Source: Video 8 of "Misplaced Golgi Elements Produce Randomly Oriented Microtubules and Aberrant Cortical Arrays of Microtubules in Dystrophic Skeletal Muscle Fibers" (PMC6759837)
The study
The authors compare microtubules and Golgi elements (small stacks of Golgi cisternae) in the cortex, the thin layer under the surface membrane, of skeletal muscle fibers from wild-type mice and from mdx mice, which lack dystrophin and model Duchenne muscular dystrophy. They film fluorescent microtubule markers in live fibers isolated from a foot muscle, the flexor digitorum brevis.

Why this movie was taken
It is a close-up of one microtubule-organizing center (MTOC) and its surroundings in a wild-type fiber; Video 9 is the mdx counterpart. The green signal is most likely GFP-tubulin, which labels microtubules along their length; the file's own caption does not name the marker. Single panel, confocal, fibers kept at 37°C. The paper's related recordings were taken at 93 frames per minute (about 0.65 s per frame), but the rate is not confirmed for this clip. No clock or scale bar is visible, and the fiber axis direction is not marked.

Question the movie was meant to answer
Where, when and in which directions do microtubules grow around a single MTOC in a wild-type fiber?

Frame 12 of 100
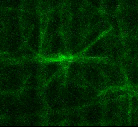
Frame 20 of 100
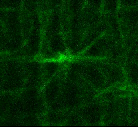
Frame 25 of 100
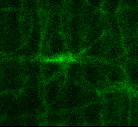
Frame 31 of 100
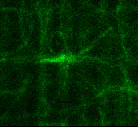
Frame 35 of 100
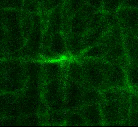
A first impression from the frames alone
The straight oblique microtubule repeatedly stops at the same outer point and later bends close to it. Seen: in frames 12, 31, 49, 66-68 and 74 the straight path ends at almost the same place relative to the bar and grid, despite shortening, gaps and fading in between. In frames 83-89 the polymer finally reaches farther and bends off the diagonal close to that point. It is cut back to near the same point by frame 91. The notes report reuse of the track but not a fixed endpoint. Established: microtubule tips can pause, bend or turn at obstacles, crossings and cortical attachments. Inference: an unlabelled node, such as a cortical anchor, another filament or a Golgi element, may act as both stop and turning point. A stable polymer whose outer part leaves the focal plane at a fixed height could look the same.

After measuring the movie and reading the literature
Two microtubule stops coincide; cause cannot be told
On one microtubule path in a living mouse muscle fiber, the growing end stopped twice at nearly the same place, grew past it without stopping in between, and finally grew on beyond it, which is too few events to tell a real stopping site from chance.

This movie has too few events to say whether the place is a real stopping site. The test that the claim needs, whether tip positions cluster beyond chance, gave p about 0.22, but it finds a simulated site in only 7.5-10% of runs. Z-stacks, EB3 and a second label do not exist for this clip.

What is seen: in one oblique arm of one wild-type fiber, 2 of 3 arrivals stalled at nearly one place, frames 10-16 and about 57-81, agreeing to 0.5-1 px depending on the fit and reference. The clip is steady. The other arrival, frames 29-35, grew through at 0.99 px/frame and held about 3 px further out in frames 35-46. The reader's frames 31 and 49 are thus passing positions. From the second stall the tip grew on to about 60 px by frames 87-90, faster than the paper's mean speed predicts, beside a static filament that confounds this part. It had not been cut back by frame 91. The bend is gentle and already begins inward of the place.

A fixed stop is therefore contradicted, and a sharp turning point is unsupported. A leaky pause site is still open. Coincidence of two ends within 0.5 px occurs in 19% of simulated tracks without a site and 47-80% with one, which favours a site modestly; a 1-px agreement would favour it less. A possible dip and return at frames 75-81 would add another arrival for a site, but depends on the background reference. On the other side, one Video 2 track ended its growth at varied lengths; it is only one track.

I had called the place off any costamere line. Opening Figure 1 corrects that: the model draws dystrophin lines at M as well as Z, with oblique microtubules curving onto them. The place is roughly midway between bands, so near an M-line if the bands are Z-lines; this is inference.

One polymer is not shown either: in frames 30-62 the inner path is nearly empty while the outer piece is visible. Focus loss is unlikely with such sharp ends but not excluded.

The paper plots this clip as a projection and gives pause durations, not positions. Position-dependent pausing is known in cardiomyocytes (PMC9633452). I favour ordinary pauses on a reused path (55%), with a leaky site second (28%). Cause and mechanism are untested.

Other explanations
1. A leaky pause site at a cortical structure: about 28%. For: 2 of 3 arrivals stalled within 0.5-1 px; coincidence ratio above; the place lies roughly midway between transverse bands (peaks x=104 and 122). If those bands are Z-lines, as the text says of transverse microtubules, this is near an M-line, where the paper's Figure 1 model draws thinner dystrophin lines and microtubules turning. That corrects my earlier statement that the place is off any costamere line. Against: passed at 0.99 px/frame in frames 29-35; nothing is labelled; local trough is at x=114-117, so the match is loose. A FIXED stop is contradicted by this passage, and the same place as a sharp turning point is unsupported (no localized kink).
2. A stable polymer leaves focus at a fixed height: about 7%. For: dim periods and a mid-path gap. Against: edges 0.9-1.5 px wide, pinhole up to 3 Airy units. No z-stack exists, so not excluded.
3. The outer piece is a separate microtubule starting or joining near (103,33): about 10%. For: nearly empty s28-31 in frames 30-62; tip held at s 37-40 in frames 1-5 and fell to 37-39 in frames 18-20. Against: continuous-looking arm in frames 9-16 and 66-94; the last retraction does not hold there (44, 39, 38, 37, 32, 32 in frames 95-100).
4. Noise or drift: excluded for the two stalls.

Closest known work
Nearest paper opened: PMC9633452 (passages), adult cardiomyocytes with EB3-GFP: pauses and rescues occur mainly at Z-disks, catastrophes off them. Same: position-dependent pausing in striated muscle. Differs: cardiac, many events; here two stalls, roughly between bands. What would be left as new is only the place (skeletal cortex, between bands), and this movie does not establish it.
PMC6759837 (source, opened): repeated growth on tracks, pause durations and the guidance model; pause positions not analysed.
Search results only, not opened: PMC4995097 (KANK1/talin cortical stabilization sites), PMC5383399 (KIF21B pausing). Oddoux 2013 was not found by search.

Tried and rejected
Clustering test: run with a power check and found nearly powerless (7.5-10%), so not used as evidence against a site. Straight-line kymograph replaced by a ridge-following path. Amplitude-free step finder unstable in dim frames, replaced by erf fits. A common stop line across arms: ends at x about 105-113 in several arms but at varied positions, by eye only. Rescue on the band near (103,33): dropped, since the last retraction does not hold there. 'Cannot be a costamere line': withdrawn after opening Figure 1. Matching Video 8 to Videos 1 and 2 failed (best 0.53). Video 6 band phase: inconclusive.

